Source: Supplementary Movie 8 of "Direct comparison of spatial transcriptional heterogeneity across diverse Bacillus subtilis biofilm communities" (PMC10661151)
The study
The authors grow the bacterium Bacillus subtilis (strain NDmed) as several kinds of surface-associated community (swarming colony, floating pellicle, submerged biofilm), measure gene expression in each by RNA-seq, and follow chosen genes in living submerged biofilms with fluorescent reporters.

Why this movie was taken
It follows two of the chosen genes together during submerged biofilm development. Strain GM3903 carries two transcriptional reporters in an otherwise wild-type background: Gfp (green) reports transcription of ackA, a carbon metabolism gene; mCherry (red) reports transcription of aprE, which encodes a secreted protease. For the submerged biofilm kinetics, the paper describes static culture in 96-well microscopy plates, in defined medium with glucose at 30 °C. Each frame is a 3D view rendered from a confocal z-stack (planes 1 µm apart), inside a drawn box with a grid. One stack per hour for 48 hours; the printed clock runs from 0 to 47 h. Scale bar 30 µm.

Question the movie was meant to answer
When and where in the submerged biofilm are ackA and aprE transcribed, and how does each signal change over time?

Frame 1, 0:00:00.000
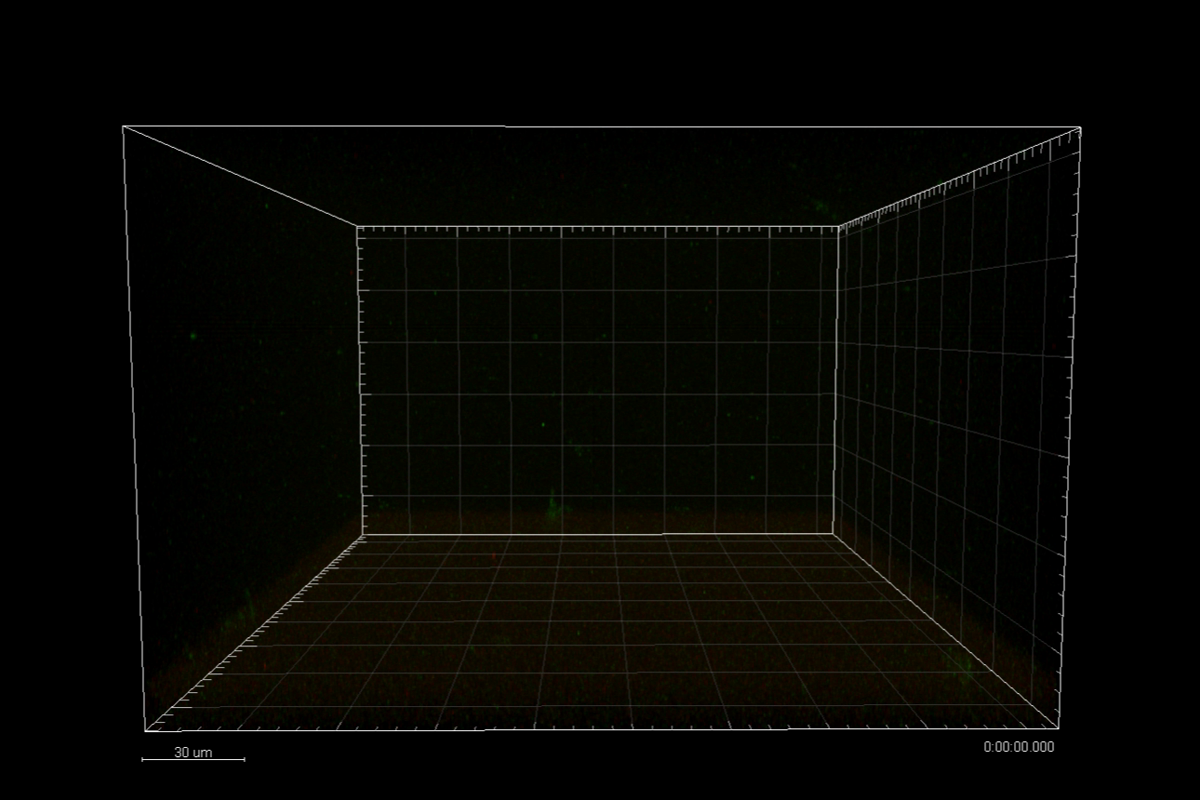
Bacillus subtilis cells begin the film with neither reporter clearly on. In a submerged biofilm, cells settle and multiply on the surface, often as chains, and build a matrix-bound layer under static medium that gradually loses glucose and oxygen. ackA encodes acetate kinase, which makes ATP while converting acetyl-phosphate to acetate. In other work CcpA, together with CodY, activates it (PMC3463425), letting fast-growing cells on plentiful glucose excrete excess carbon. aprE encodes subtilisin, a secreted protease that releases peptides and amino acids from protein. AbrB and SinR hold it off until Spo0A lifts them, and phosphorylated DegU activates it (PMC3380070), often in only some cells. The pair therefore tests whether the community moves from glucose overflow to scavenging, and whether different cells do each job. Both proteins are probably long-lived, so signal can outlast transcription.

At 0 h the volume is almost dark, with a few faint Gfp specks and small patches, some near the base. This need not mean an empty well: at the same clock time a companion well of constitutively Gfp-labelled cells already has single cells and short chains scattered over the base and through the liquid. Many cells here are probably present with ackA low. The weak, even mCherry-channel haze along the base outlines no cells, so it is more likely background than aprE transcription.

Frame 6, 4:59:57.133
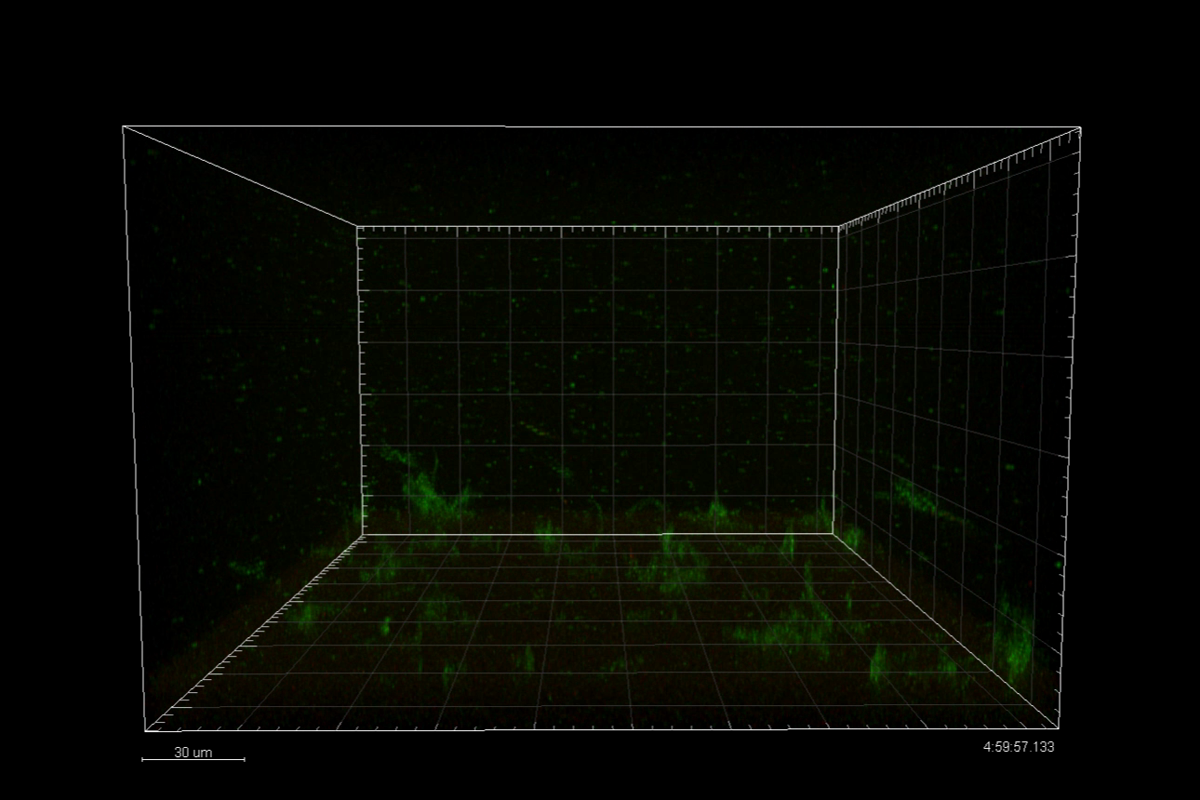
The bacteria are multiplying with ackA coming on and aprE still silent, as expected while glucose remains plentiful. Gfp-positive cells were sparse for the first two hours, then spread from about 3 h, and by 5 h they form ragged clumps on the base, some rising well above it, though most of the base is still unlabelled. Gfp-positive specks in the liquid also multiply, so free-floating cells transcribe ackA too and expression does not require attachment. Growth and Gfp build-up per cell probably both contribute. In a companion well of constitutively labelled cells, chains already cover much of the base by this hour, so part of the spread here may be existing cells switching ackA on.

The clumps rarely keep the same place or shape from hour to hour, so chains or aggregates may shift, detach or settle, or the imaged field may move. That does not make them matrix-free: in the companion strain reporting the matrix gene tapA, surface clumps transcribe it during these same hours. The slanting dotted rows above the base are probably drifting cells or clumps caught in successive confocal planes.

The mCherry haze has not risen with cell number, supporting background. aprE is probably still repressed, with little need yet to scavenge protein.

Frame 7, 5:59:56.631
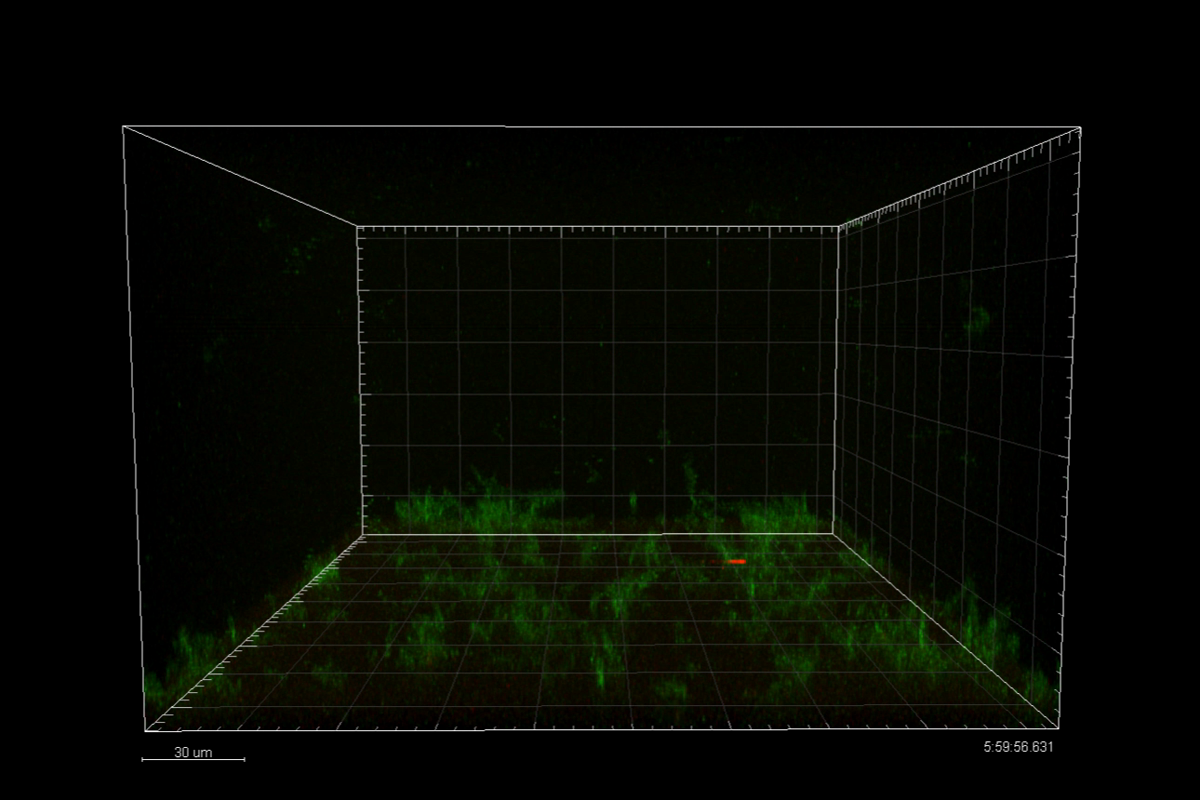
The community's ackA signal shifts from the liquid to the surface. Nearly all the Gfp-positive specks that filled the medium an hour ago are gone, while brighter ackA-expressing clumps spread to cover about a fifth of the base, still separated by wide gaps, with a few loose tufts above. Free cells may have settled or been captured by growing chains, or swum out of view toward the oxygen-rich surface. However, in companion wells with constitutive Gfp or a reporter for the flagellin gene hag, cells remain abundant in the liquid at this hour. Free cells may therefore persist here too, with a faint ackA signal diluted below detection by division. The movie cannot tell these apart without a general cell marker.

The clumps themselves have brightened as well as spread, which fits continued Gfp synthesis in surface cells, although more chains overlapping along the line of sight would also add signal.

One intense mCherry object, several micrometres long, now lies near the base. It could be a rare early aprE-expressing cell or short chain, but its isolation and streaked tail also fit fluorescent debris. The layer as a whole remains aprE-silent.

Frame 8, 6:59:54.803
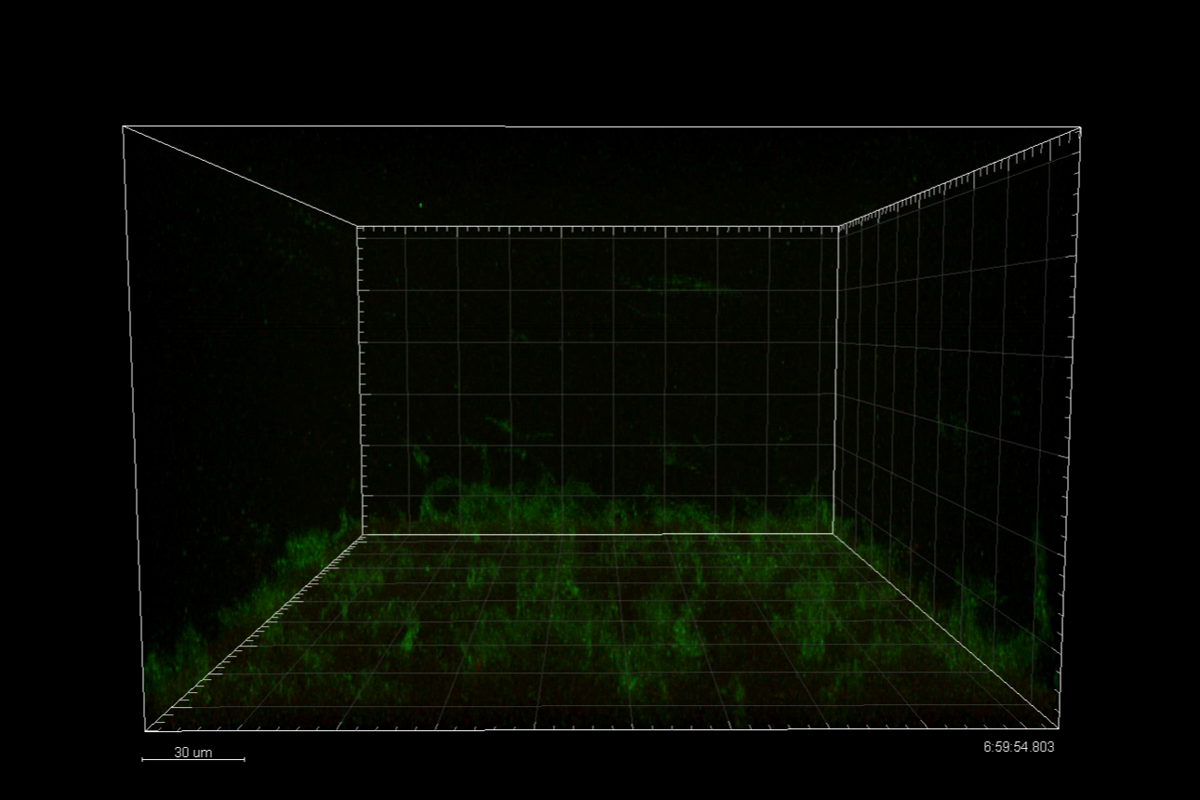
The ackA-expressing cells are filling in the base: patches separated by wide gaps an hour ago now merge into a more even carpet. The layer spreads sideways more than it thickens, probably because dividing chains grow into open surface while loose clumps settle, and perhaps because more resident cells become ackA-positive. Its patches cannot be matched reliably with those of an hour ago, and thin wisps remain in the liquid, so some of this biomass is probably still weakly anchored.

Gfp within patches stays about as bright or slightly dimmer. If the added biomass comes mostly from division, stable Gfp would be diluted without new synthesis, so ackA is probably still being transcribed, consistent with remaining glucose.

The intense mCherry object has gone. Since mCherry is long-lived, it more likely drifted away than switched off, which favours debris or a loose cell over an aprE-expressing resident. No mCherry-positive population has appeared, so aprE remains essentially silent.

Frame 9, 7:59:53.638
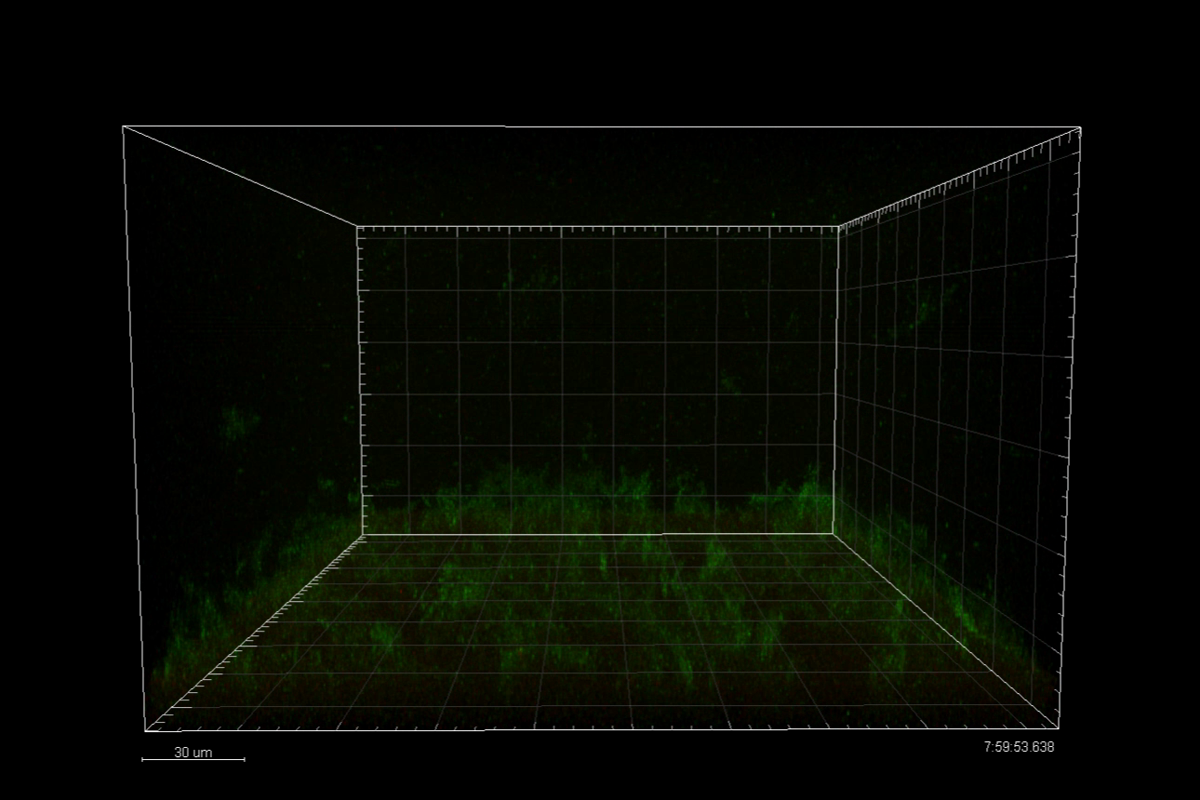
The ackA-expressing layer has stopped filling in and becomes patchier, but it keeps most of its signal. Gfp over the base falls only modestly, the brightest patches dim somewhat and gaps reopen between them. Chains have probably been rearranged, and a few loose clumps and scattered specks in the liquid are consistent with some detachment.

The brighter tufts at the edges now appear to sit above a weakly labelled zone next to the surface. The cell-free mCherry background band rises in the box with them, by about 2 to 4 µm, so most of this apparent lift probably means the stack began slightly lower. It is not evidence that chains have left the surface or that basal cells have shut ackA down.

The modest dimming could still reflect dilution of stable Gfp by growth, fewer cells in the brightest clumps, or slower ackA transcription. Without a general cell marker these cannot be separated. The mCherry haze outlines no cells and does not strengthen over the base, so aprE induction is not established.

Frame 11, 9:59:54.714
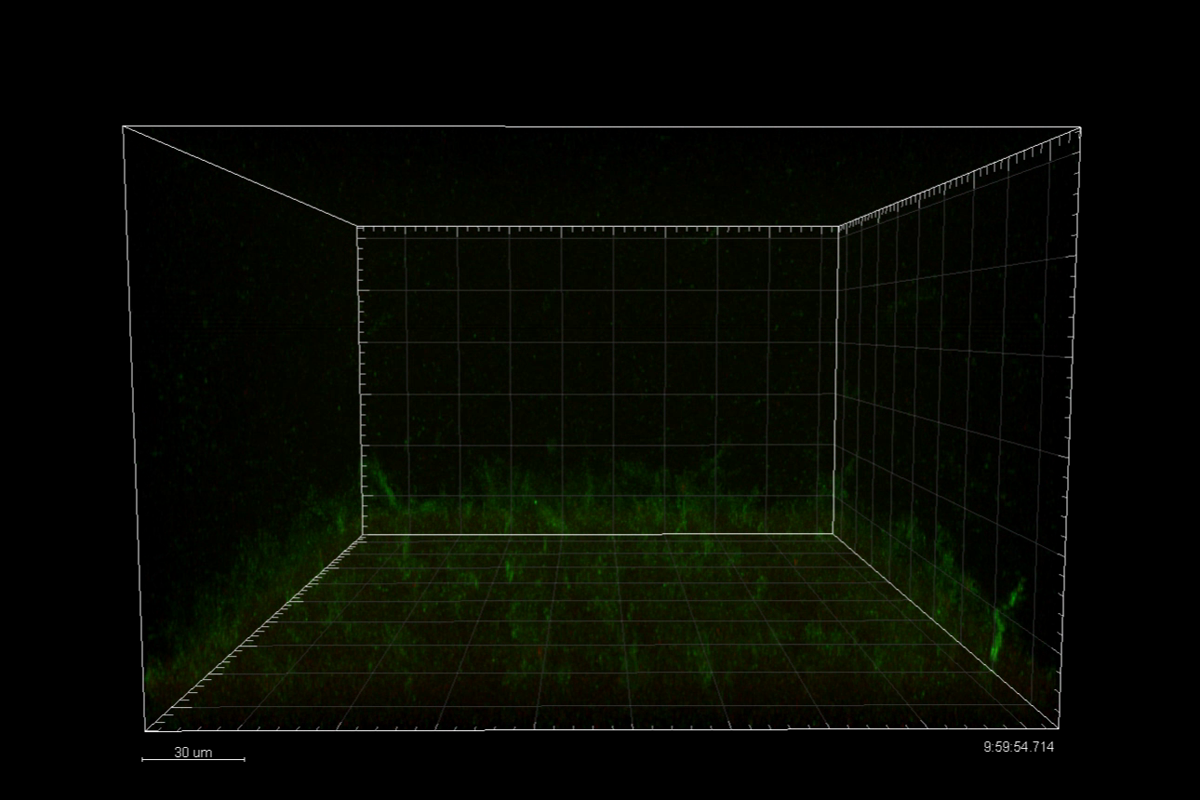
The community is evening out into a fine-grained layer of ackA-expressing cells. Over these two hours the broad Gfp clumps on the base break up into small flecks and short strands, while the cloud-like clumps in the liquid drift through and are gone by 10 h. Taller strands rise above the layer at 9 h and mostly subside by 10 h. Many remaining patches keep their arrangement, almost in place from 8 to 9 h and moving together by about 5 µm by 10 h, so the layer is holding together better than before.

Gfp over the base barely changes while its clumps spread out. Dilution by growth outpacing new synthesis would fit the dimmer clumps, but so would thinning as chains disperse, so falling ackA transcription is not shown. One strand roughly 20 µm long stands out at the edge at 10 h, much brighter than its neighbours. It is probably a bundle of parallel chains, though stronger ackA expression in one lineage is possible.

A faint compact mCherry body, distinct from the haze, lies in the layer at 9 and 10 h and moves the same few micrometres as the Gfp texture. It may be a resident early aprE-expressing cell, consistent with induction in only some cells, but it remains nearly alone.

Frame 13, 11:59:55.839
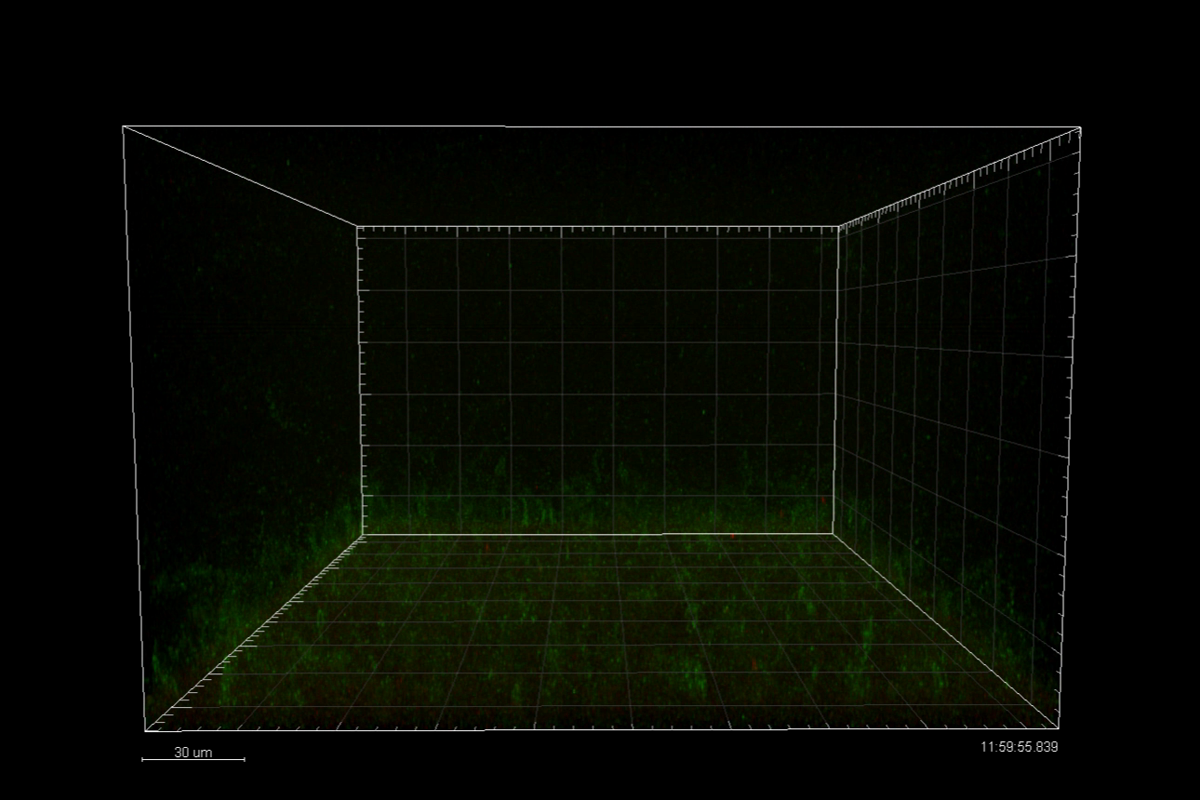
The community keeps a thin, fine-grained layer of ackA-expressing cells on the base, with Gfp over the base rising modestly by 12 h. That gain, if the cells are still dividing, needs new Gfp to outpace dilution, so ackA is probably still transcribed. Part of it could instead come from more cells in view.

The layer moves as a whole relative to the imaged field. The faint mCherry body seen at 10 h travels about 20 µm by 11 h and a further 30 µm or so by 12 h, and the Gfp texture shifts by similar amounts in the same direction. Field drift, slow flow or sliding of the whole layer would fit. Patches changing place hourly therefore do not by themselves show weakly anchored chains, and the bright strand at the edge, gone by 11 h, could simply have been carried out of view.

The travelling mCherry body has now persisted for several hours, as expected of a rare aprE-expressing cell held in the layer, although long-lived debris would look the same. A much brighter mCherry spot on the base at 11 h is not recovered at 12 h. Without multiplying positives, population-wide aprE induction has not begun.

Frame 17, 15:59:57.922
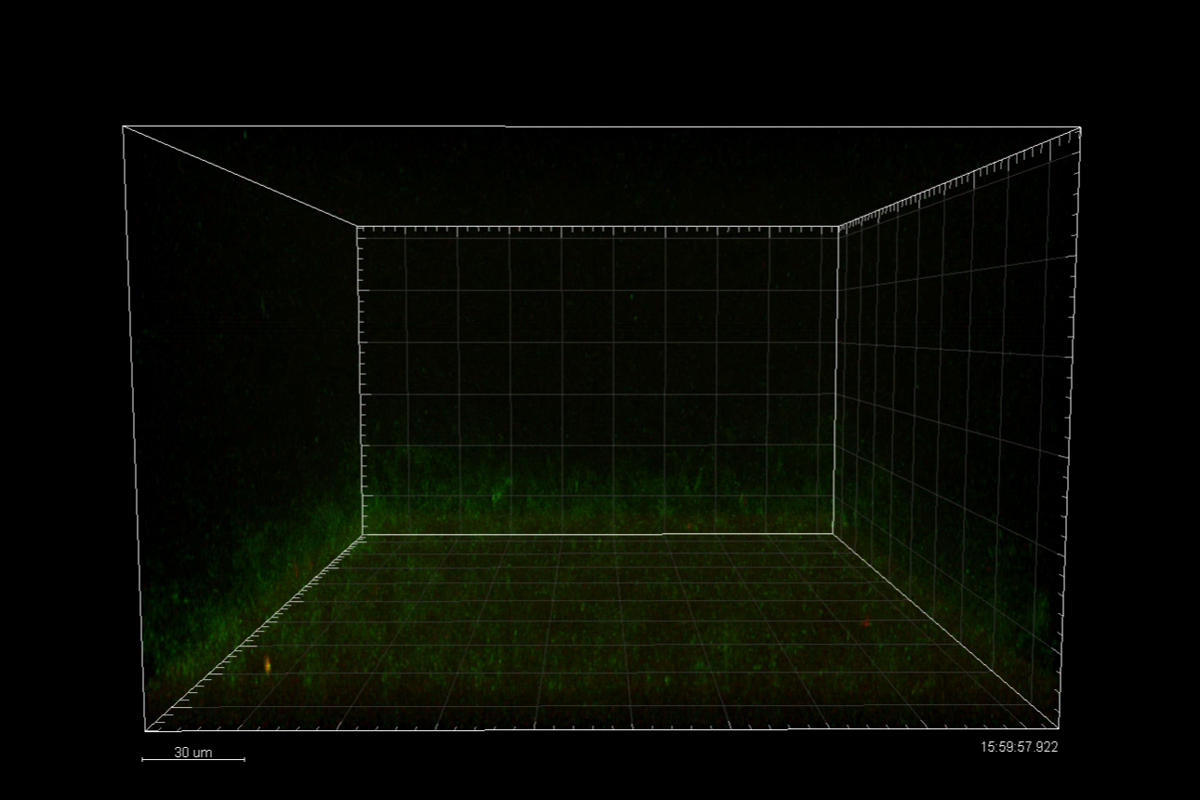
The ackA-expressing cells are packing into a finer, more even layer, while the community's overall Gfp stays near its plateau. Distinct strands and tufts persist to about 14 h, then largely give way by 15 to 16 h to a finely speckled lawn with fewer gaps. Cell division filling open space, or long chains breaking into shorter units, would both fit. The second has some support: in the companion strain, clumps transcribing the matrix gene tapA dwindle between about 12 and 16 h, leaving an even lawn of hag-expressing cells. Gfp neither climbs sharply nor collapses, so there is no sign of a burst of ackA transcription, but stable Gfp would hide a modest decline.

aprE remains off, or very weak, in nearly all cells. A single bright mCherry object at 13, 14 and 15 h lies roughly 20 to 25 µm further along the base each time, so it is probably one body rather than separate inductions. Between 13 and 14 h the Gfp texture appears to shift by a similar distance, which suggests the body travels with the layer or the imaged field. At 16 h a compact object is intense in both channels. It could be a cell transcribing both genes, but its isolation and its Gfp-channel signal far above its neighbours' make broadly autofluorescent debris at least as likely.

